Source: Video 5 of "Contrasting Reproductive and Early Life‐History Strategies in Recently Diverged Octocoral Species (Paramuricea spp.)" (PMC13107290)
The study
The authors kept colonies of two colour morphs (yellow and purple) of Atlantic Paramuricea sp., collected as fishing bycatch off Cape St. Vincent, Portugal, in separate tanks. They recorded gamete release, embryonic development, larval shape, behaviour and settlement in each morph.

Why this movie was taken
It is part of the description of larval behaviour in the purple morph. It shows a live larva, pink to purple in the frames, with no stain or fluorescent marker, in a single colour panel on a dark background with scattered debris. Cultures were kept at about 16°C. The larva is 4 days old or more; its exact age is not stated. The view looks like a stereomicroscope recording, but the set-up for this clip is not stated. The scale bar reads 200 pixels, with no physical length given. No clock is printed, the frame interval is not stated, many frames are duplicates, and the field of view may not be fixed.

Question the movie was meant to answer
How does a purple-morph larva of this age move, if at all, and what is its body shape as it does so?

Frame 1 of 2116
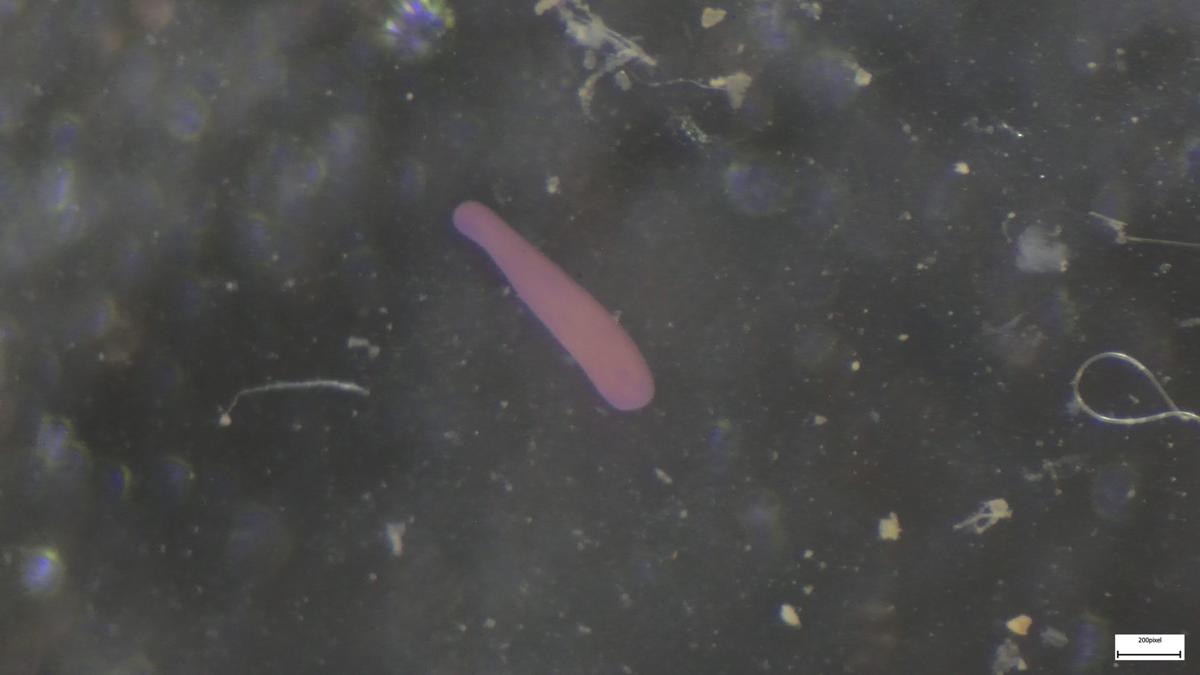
The organism is a planula, the non-feeding dispersal stage of a *Paramuricea* octocoral, which must travel to a surface before it can settle and become a polyp. In octocoral planulae generally, a ciliated ectoderm surrounds an endoderm stocked with maternal yolk, and lipid helps set buoyancy. Coordinated ciliary beating drives swimming or gliding, while contractile epithelial cells bend, lengthen or shorten the body. The blunt aboral end usually leads and later attaches, and the mouth forms at the opposite end. The recording asks how this purple-morph larva, at least four days old, moves and what body shape it holds while doing so.

At the start the larva is well past the rounded embryo stage: it is a long, nearly straight club, several times longer than wide, broad at one end and tapering to a slender, rounded tip with a slight neck behind it. The broad end is probably aboral, but the direction of travel will have to test that. Its smooth, evenly opaque body fits an intact epithelium over remaining yolk. A faint fuzz along its margin could be cilia, though they are not resolved. It shows no tentacles or flattened base, so it has not metamorphosed; a single frame cannot tell whether it is moving.

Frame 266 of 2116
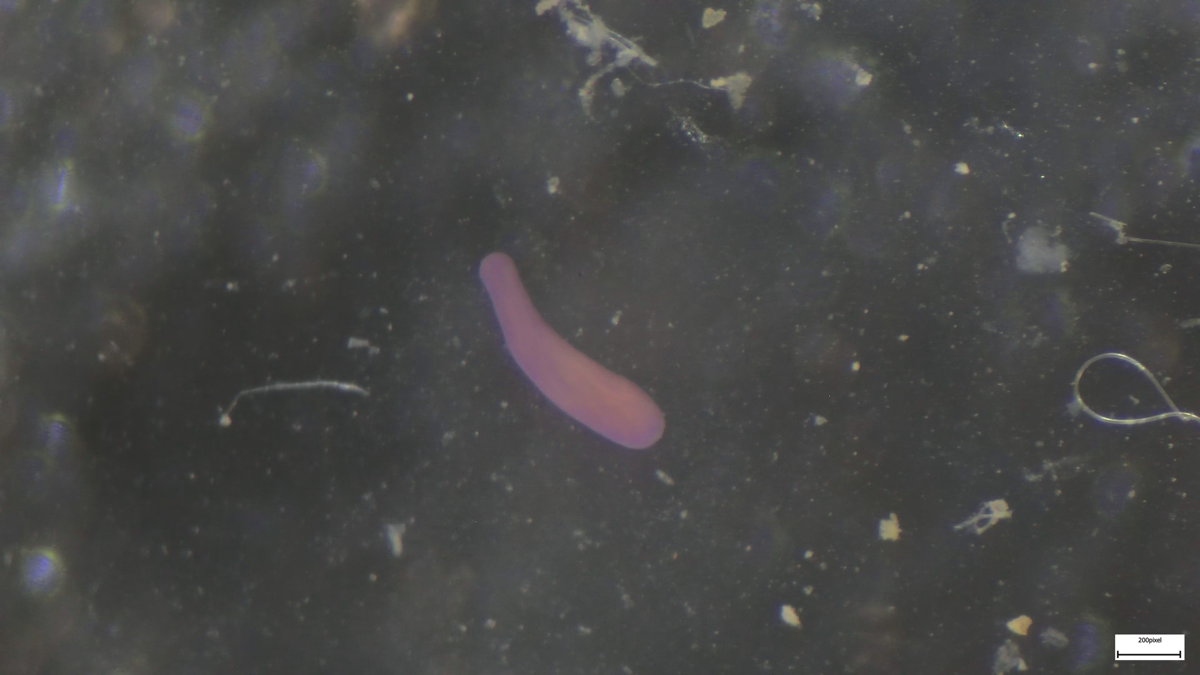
The planula is travelling slowly with its broad end in front, which supports the earlier guess that this end is aboral, though a mouth is still not visible. At first the narrow end draws in while the front barely moves, shortening the larva by about 5%, probably through contractile cells. The body then creeps obliquely, almost as far sideways as forward, before its forward pace begins to rise. Against debris that stays put, it covers about a fifth of its body length. Cilia beating over the ectoderm probably supply the thrust, since no wave of squeezing passes along the body.

The body also turns from a nearly straight club into a shallow arc. The bend appears first behind the narrow tip, then extends through the trunk. Contractile epithelial cells shortening along the concave side could produce this and help the larva steer. A dark spot near the broad end slides from the midline to the convex flank while the heading hardly changes, so the larva is probably also rolling slowly about its long axis, by a fraction of a turn. An already curved body turning in this way could account for part of the new bend. The spot may be an indentation or pigment; it cannot be identified.

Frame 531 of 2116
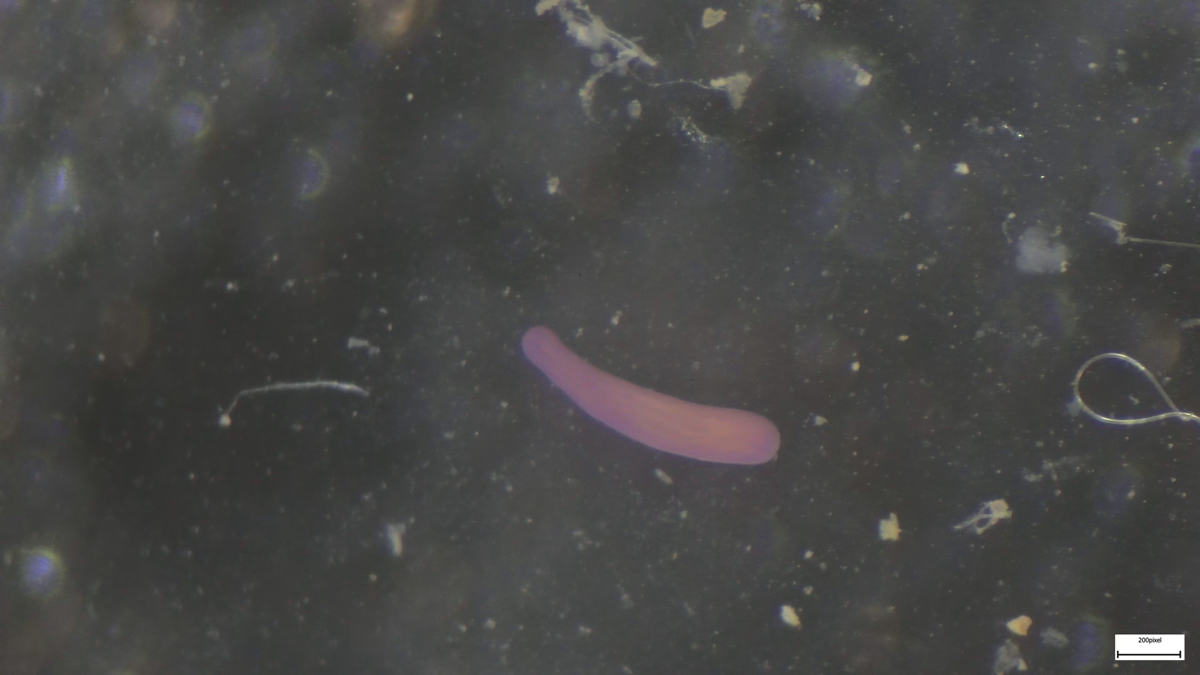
The planula keeps gliding with its broad end first, but now along a curved path and faster. The leading end advances by nearly half a body length, and the pace roughly doubles, unevenly, over the interval. The front swings toward the concave side of the body, while the narrow end trails through space the trunk occupied earlier. Progress without a squeezing wave still favours ciliary thrust, and its rise suggests stronger or better-aligned beating. The bent body probably redirects that thrust into a turn; uneven ciliary beating on the two sides could also turn it.

The same side stays concave throughout, so there is no full roll, although trunk markings still drift slightly toward the convex flank, as in a slow partial roll. The bend behind the tip eases as the front part curves, and the larva becomes roughly a tenth longer, slightly narrower and more evenly tapered. Relaxing longitudinal contractile cells could allow that lengthening, although a body tilting into the focal plane would also look longer. Faint lengthwise streaks in the trunk may be yolk-rich endoderm or internal folds; their identity cannot be resolved.

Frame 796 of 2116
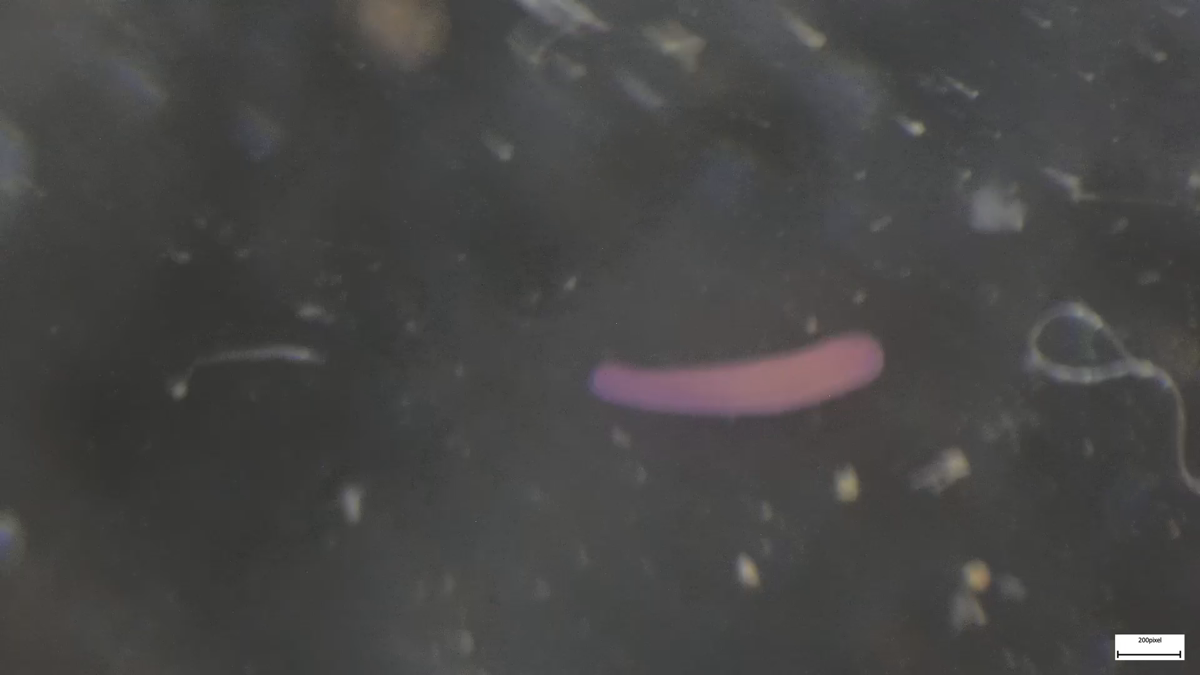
The planula continues its steady glide, broad end first, and completes more of the turn. Measured against the debris, because the whole view shifts at the end, its front advances by just over half a body length at an almost constant pace. Its long axis swings through nearly 30 degrees toward the concave side. Even progress with only a few per cent change in length again fits continuous ciliary beating better than peristalsis.

The front turns first, while the trailing part straightens and comes into line more slowly, so the larva passes through a shallow, nearly symmetrical crescent. Longer-lasting contraction on the concave side probably holds this curve and turns the path, though uneven ciliary thrust could contribute. The same side stays concave, which excludes a full roll, but the pale trunk streaks drift slowly from the concave side toward the convex flank, so the partial roll probably continues. The larva shares its focus with debris that stays put, as expected if it glides close to a surface, although contact cannot be seen. In the related *Paramuricea clavata*, larvae stay on the bottom and crawl (PMC7581755). The trunk streaks disappear only as focus is lost, so this is not evidence of internal change.

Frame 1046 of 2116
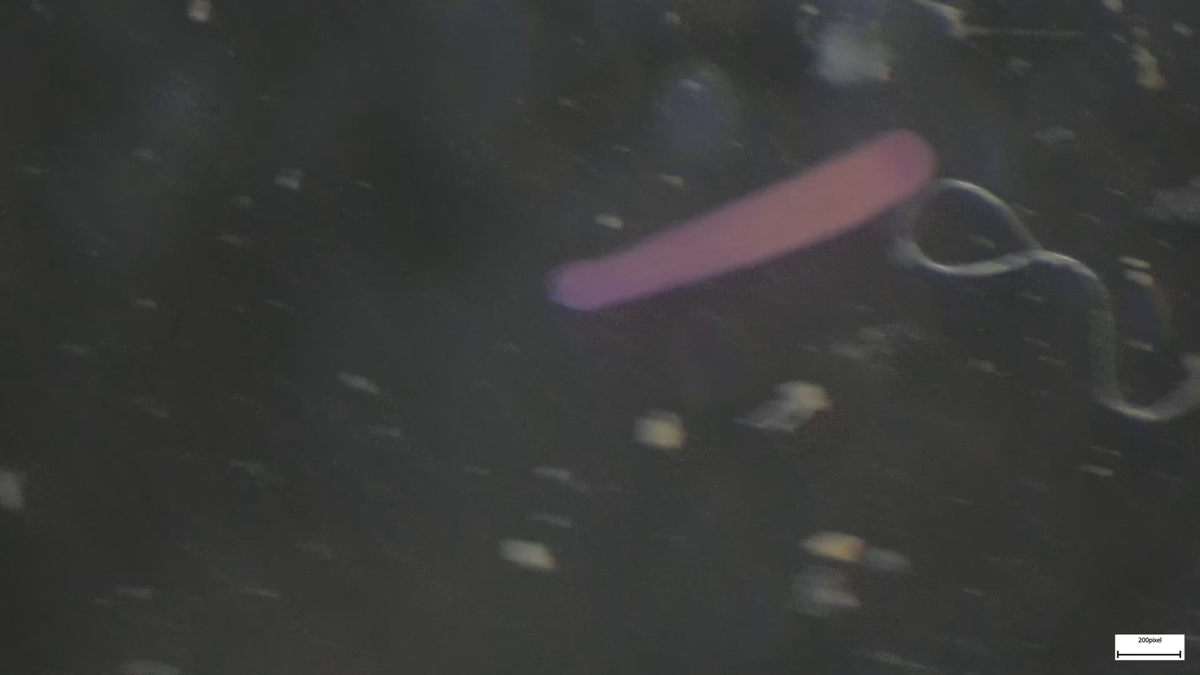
The planula keeps gliding broad end first and comes out of its turn by straightening. Relative to the debris, it advances a little over half a body length at a fairly even pace. Its long axis swings only about another 10 to 15 degrees, less than in the previous interval. The crescent opens gradually into an almost straight club, with a slight neck again behind the narrow tip. Relaxation of contractile cells on the concave side probably releases the bend while cilia keep supplying thrust; a slow roll that carries the bend out of the plane of view could contribute.

The larva has not grown or stretched: the debris spacing enlarges by the same third, so magnification changed. With its scaled length steady and no squeezing wave, extension is not driving the advance. The narrow end first moves at a shallower angle than the front, then swings into line, as expected for a flexible trailing body.

By the end the leading tip lies beside a looped strand, but motion smear hides the narrow space between them, so neither contact nor exploratory behaviour can be inferred.

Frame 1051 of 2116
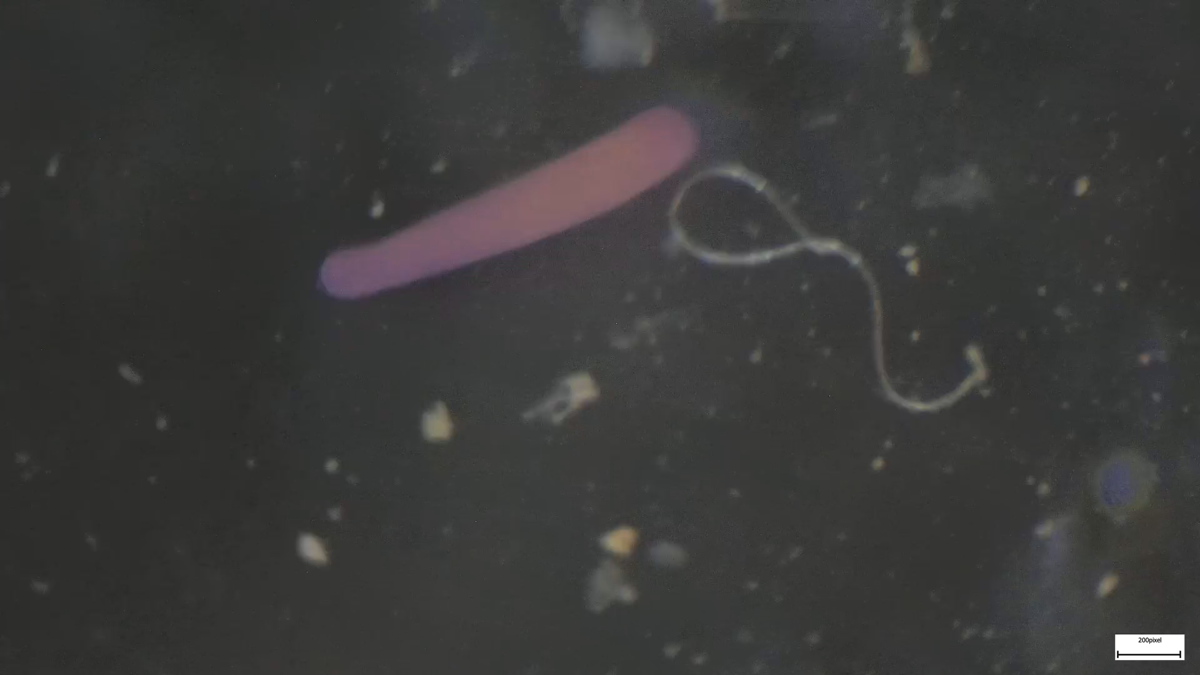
The planula shows no clear change in behaviour over these few frames. It keeps the same nearly straight club shape, slope and length, with its broad end still facing the strand. Almost all of its large displacement is shared by the debris, so the dish or field of view moved and the larva did not dart backward. The small offset that remains is no larger than the error expected from motion smear and differences in depth, so it says nothing about whether the cilia sped up, stopped or reversed.

With less smear, a narrow gap is visible between the leading tip and the looped strand. The strand keeps its looped form, and the larva neither bends away nor shortens, so a contact response is not supported. Its steady shape suggests that contractile tone along the body is holding constant, although this interval is too brief to judge its glide.

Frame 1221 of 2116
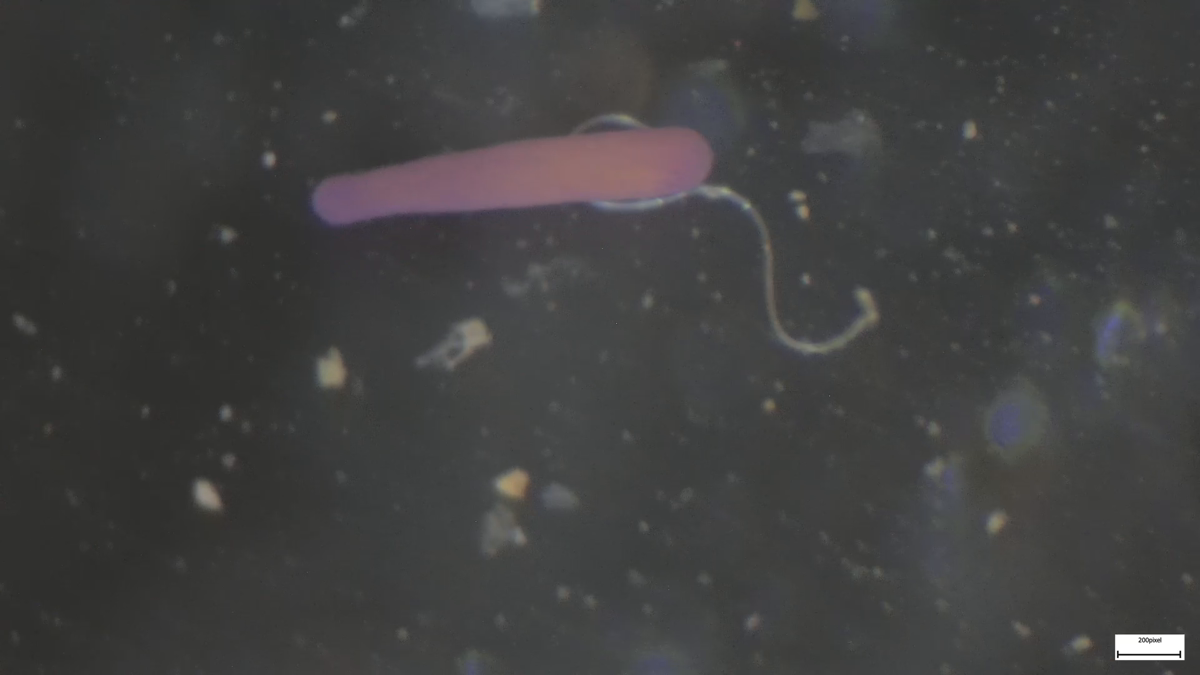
The planula keeps gliding broad end first and begins a new turn, this time with its body almost straight. Against the debris, its front advances by a little over a third of a body length, close to its earlier pace, while body length stays constant and no squeezing wave appears. Continuous ciliary beating remains the best explanation for the thrust.

The long axis swings by about 15 degrees, mostly late in the interval, as the front moves sideways and the narrow end follows with little sideways shift. A slight bend near the front straightens during the swing, so this turn does not need a held crescent. Uneven ciliary thrust, perhaps helped by the straightening, could drive it; water stirred as the view shifts is another possibility. A purple patch across the front and pale trunk markings both drift toward the inside of the turn, so the slow roll probably continues in the same sense as before.

The front passes over the looped strand, hiding part of it, without pausing or recoiling. The strand keeps its shape and place among the debris, so the larva is not visibly pulling it. It probably glides above this part of the strand, although light contact cannot be excluded.

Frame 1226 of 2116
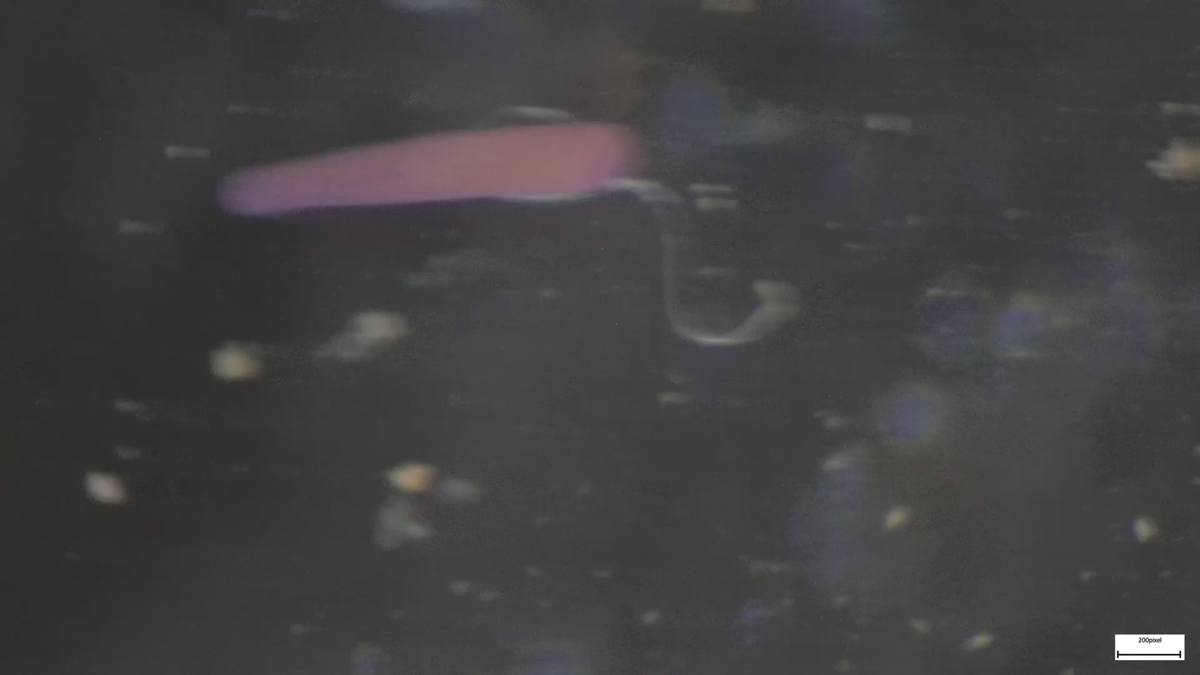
The planula shows no clear change in behaviour over these few frames. The larva, the looped strand and the surrounding debris are displaced together, so this is another movement of the dish or field of view and not a backward dart. Its front seems to gain slightly on the debris, but the offset is within the motion smear, which also makes the body look longer. It therefore cannot show that the larva sped up or stretched.

The larva keeps its nearly straight club shape and almost the same heading, probably because contractile tone is steady. This displacement does not visibly swing it, which slightly weakens the idea that stirring from a view shift caused the previous turn, although the test is very brief. The broad end still covers part of the strand, with no recoil, bending or visible pulling. Sharing the displacement does not show attachment, because separate debris moves the same way.

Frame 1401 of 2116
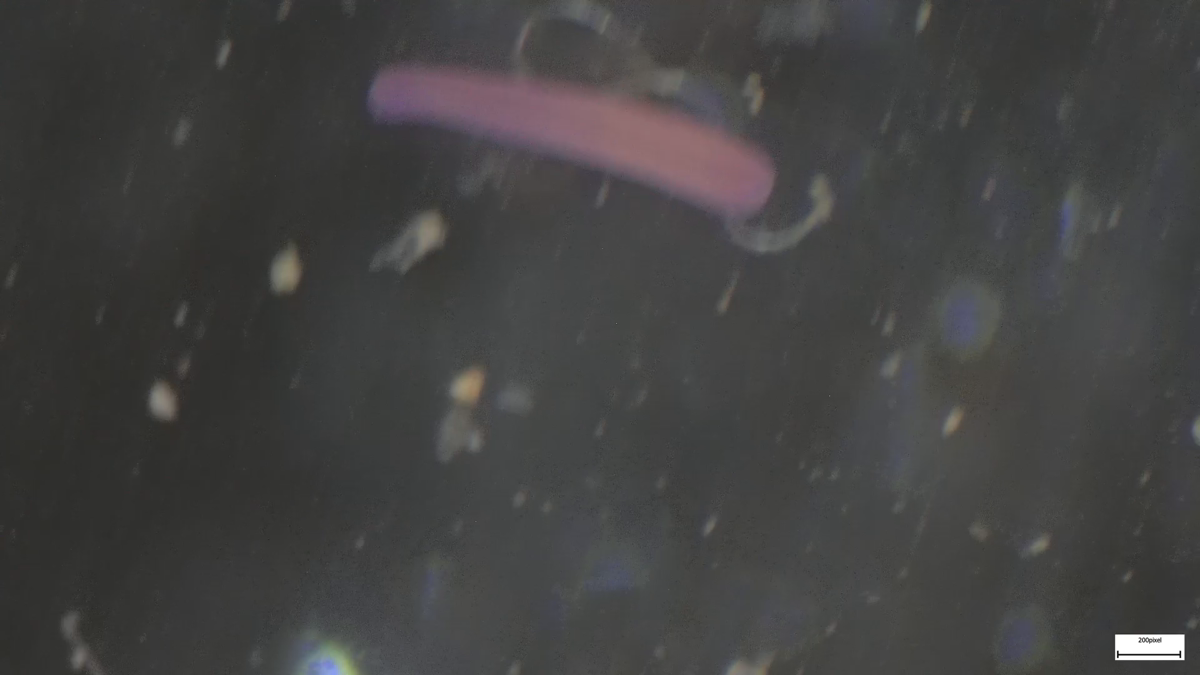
The planula glides on, broad end first, and swings its long axis through roughly another 20 degrees, this time bending into a turn. Against the debris, the narrow end advances about a quarter of a body length along a nearly straight line, while the front also sweeps sideways. The bend shows first near the front and spreads into a shallow crescent, concave toward the inside of the turn. Contractile cells on that side probably shorten while cilia keep supplying thrust; stronger ciliary beating on the outer side could add to the swing. The body lengthens by only a few per cent and no squeezing wave appears. The swing slows late, although the larva keeps advancing, so turning and propulsion may be controlled separately; in the sea anemone *Nematostella*, ciliary drive and muscular shape change appear to be independent systems (PMC13499137).

The front slides across the strand, uncovering one part as it hides another. The strand keeps its shape and place among the debris, so the larva passes over this part of it without sticking. The purple patch at the front shifts onto the inner margin and thins there, and trunk markings drift the same way, so the body also keeps rolling slowly.

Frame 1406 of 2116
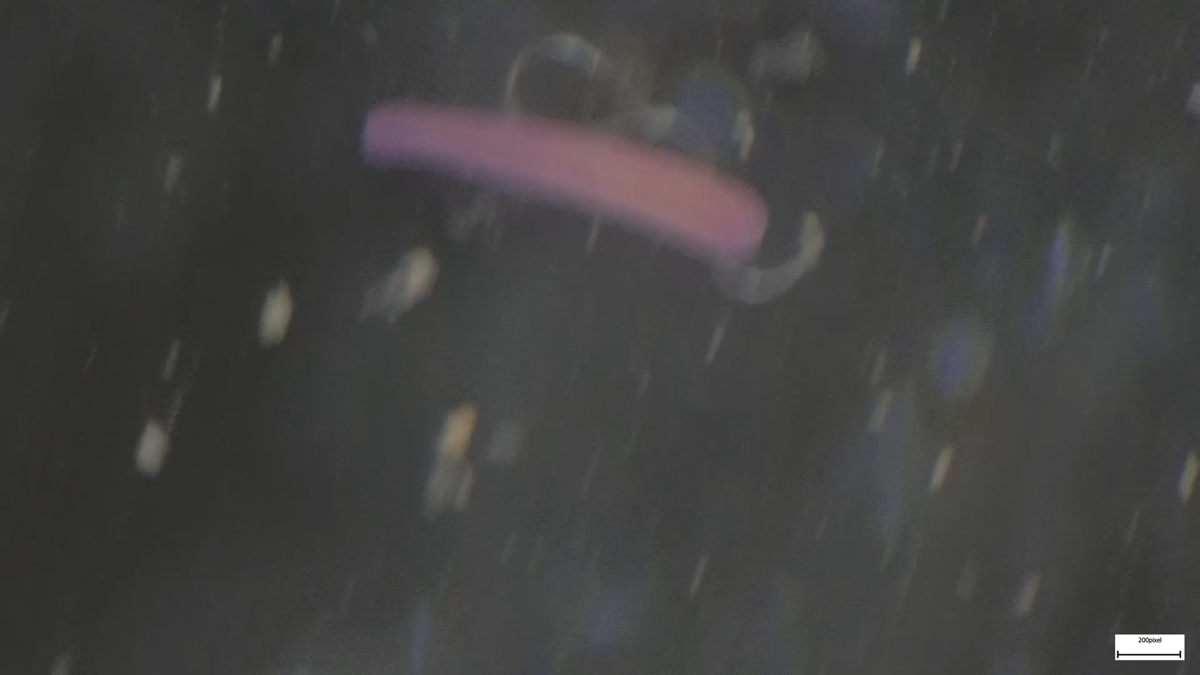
The planula shows no clear change in behaviour over these few frames. Its body, the strand and the surrounding debris are all displaced in nearly the same direction, so the dish or field of view moved again and the larva did not dart sideways. The larva lags the debris slightly, but this is within the range of motion smear and depth differences, so it cannot reveal a change in ciliary thrust.

The larva keeps the same shallow crescent, length and heading, concave toward the inside of its recent turn. It neither straightens nor shortens during the displacement, so the contractile cells on the concave side are probably holding steady tone, although the interval is too brief to tell a held bend from a slowly changing one. The front still overlaps the strand, with no recoil or visible pulling. Their similar displacement is not evidence of attachment, because the debris moves too.

